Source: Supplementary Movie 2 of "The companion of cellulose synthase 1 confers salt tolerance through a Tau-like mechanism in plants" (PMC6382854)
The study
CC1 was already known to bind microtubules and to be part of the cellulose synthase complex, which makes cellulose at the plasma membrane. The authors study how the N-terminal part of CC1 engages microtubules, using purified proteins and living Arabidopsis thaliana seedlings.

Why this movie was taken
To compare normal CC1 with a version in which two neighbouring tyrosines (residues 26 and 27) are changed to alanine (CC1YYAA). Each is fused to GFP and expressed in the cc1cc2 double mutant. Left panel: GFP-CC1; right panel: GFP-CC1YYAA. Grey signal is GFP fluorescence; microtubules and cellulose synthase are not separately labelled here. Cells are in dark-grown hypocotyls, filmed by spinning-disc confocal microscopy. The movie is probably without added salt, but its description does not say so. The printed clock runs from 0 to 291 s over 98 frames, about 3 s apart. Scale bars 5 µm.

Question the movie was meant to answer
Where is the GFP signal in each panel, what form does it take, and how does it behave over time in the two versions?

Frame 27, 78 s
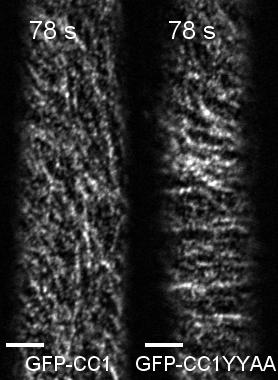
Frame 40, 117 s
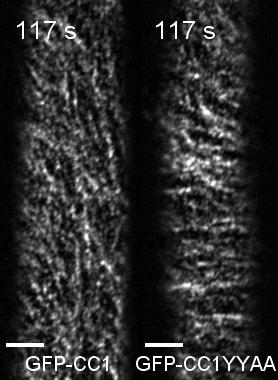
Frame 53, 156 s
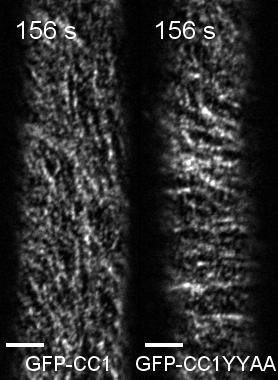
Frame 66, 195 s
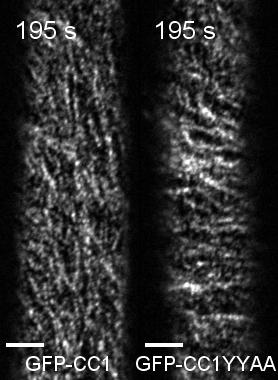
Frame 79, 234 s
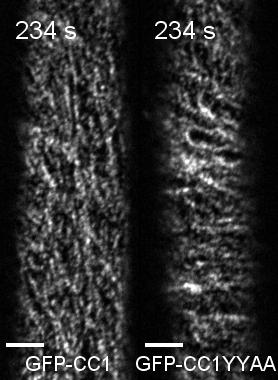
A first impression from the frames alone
Two mutant streaks bend around a darkening gap and join at one end into a rounded outline. The gap between two streaks darkens from about 60 s, its borders curve, and one end is closed by about 222-234 s; the outline is still there at 291 s. Lines that report cellulose synthase tracks would not be expected to close into a smooth oval within minutes. An organelle, probably plastid- or ER-associated, may be pressing on the cortex and displacing complexes, or part of the CC1YYAA pool may lie in cytoplasm or on an internal membrane around an organelle. The second reading would change what a 'streak' means in this mutant and could be mistaken for altered microtubule association. The images show the shape change; its cause is inference.

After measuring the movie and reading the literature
Rim-bordered gap between cellulose synthase tracks darkens
In one mutant plant cell, one gap about 1 by 3 micrometres between lines of membrane spots gradually emptied and its left end became rounded; a published figure that appears to show the same cell has a straight microtubule bundle running through the gap, so ordinary rearrangement of microtubule-independent tracks is the likeliest cause, but no organelle marker was imaged and the cause is untested.

What could not be tested comes first: the depth below the gap, any organelle, and the microtubules over time. The cause is therefore inference. What is seen is one gap in one CC1YYAA cell.

The dark patch is real. In a fixed mask its brightness falls from 39 to 13 grey levels, the border brightens slightly, and the cell as a whole loses under a tenth of its signal. There is no drift or jump. The late patch measures about 3.3 by 1.1 µm.

The story of two streaks bending and joining is only partly right. The gap, and the oblique streak that becomes its left end, are there in the first frame. The leak level of its border is about the same at start and end, with fluctuations between. The middle empties, the left border bows, its corner fills in, and the right part of a longer gap is cut off between frames 73 and 79. The gap does not widen.

The most useful evidence is in the paper. Fig. 5d appears to show this same cell with labelled microtubules, matched by eye. A straight bundle runs lengthwise through the gap in the time average, and the long borders run roughly across it. The cortex is thus in focus, and the long borders are not two converging microtubules. The small left arc lies near another bundle. In Supp. Fig. 7a one more CC1YYAA cell has bright-edged openings also in the CESA6 channel, so such rims can be synthase tracks. The internal pool shown is spot-like.

A last test followed foci. One focus lay in the gap; it moved towards the lower border by frame 35 without fading. Afterwards no new track began there, against two to four at six control positions. The first result suits ordinary track movement, though on one focus; the second suits a patch that excludes complexes, though the gap was chosen for being dark. The rim's foci were slow, but so was an ordinary streak.

A link to the mutation is not shown. The one GFP-CC1 cell also has a curved-bordered gap and many deepening gaps, but the mutant cell has strict-threshold gaps more often, 9 against 1 of 17 frames. One cell per genotype cannot settle it.

I put ordinary track rearrangement at about 60% and an underlying organelle at about 25%. Papers opened describe disordered trajectories after uncoupling and movement without microtubules, but no closing gap in the passages read. A z-stack with plastid and ER markers plus tdT-CESA6 would decide. Interest is low: a caution against reading every streak as a microtubule track.

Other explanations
Organelle (plastid/ER/Golgi) beneath the cortex, keeping complexes out: about 25%. FOR: size, smooth left end, fixed position, 0 new foci late, slow rim. AGAINST: gap present at frame 1, does not widen or push its long borders apart, microtubule bundle straight in the time average. An organelle below the bundle is not excluded; no test could be run.
CC1YYAA on an internal membrane around an organelle: about 4%. FOR: smooth left rim; the paper shows an internal pool. AGAINST: that pool is trans-Golgi-like spots; the rim was an oblique streak at frame 1 and is continuous with ordinary streaks; right side weak.
Two microtubules guiding the borders: about 4%. AGAINST: Fig. 5d bundles run roughly across the long borders. The short left-end arc lies near the left bundle and could be guided locally.
Focus, bleaching or display artefact: about 7%. AGAINST: local change, no drift, rim brightens. FOR a contribution: background subtraction and averaging exaggerate depth and smoothness.

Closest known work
Nearest: PMC6382854 (opened, source): apparently the same cell, microtubule-independent CC1YYAA movement. Left as new: only the time course of one gap (darkening, left end rounding) and that it carries a microtubule bundle. PMC9477734 (opened, passages): CSC trajectories more disordered when uncoupled from microtubules by oryzalin or pom2-8; cotyledon cells, no closing gaps in what was read. PMC6161165 (opened, passages): hypocotyl CSCs move about 400 nm/min, on, off or without microtubules; no gaps in what was read. PMC10656550, PMC10726010 (search openings only): Golgi-to-cortex CESA delivery; plastid-ER contacts; no organelle footprint in a CSC layer in what was read. Chan and Coen on autonomous CSC guidance is recalled from memory, not found in the search, and is not used as evidence.

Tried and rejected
Gap census: at 0.35 of local mean and >=110 px, 9 of 17 sampled frames in the mutant cell and 1 of 17 in the control cell contain a gap. This favours the mutant, but it is 1 cell per genotype with different track spacing, so no genotype claim. Leak-level measure: this gap is the extreme of a continuum. Rim kymographs: indecisive, crowded foci and bidirectional motion bias speeds low. Segmentation at 0.5 of cell mean found no gap at sampled frames up to 25 and later joined it to the region on its right. Focus tracking: only 1 focus inside, so movement versus fading rests on n = 1. Microtubule position read by eye from the figure only.

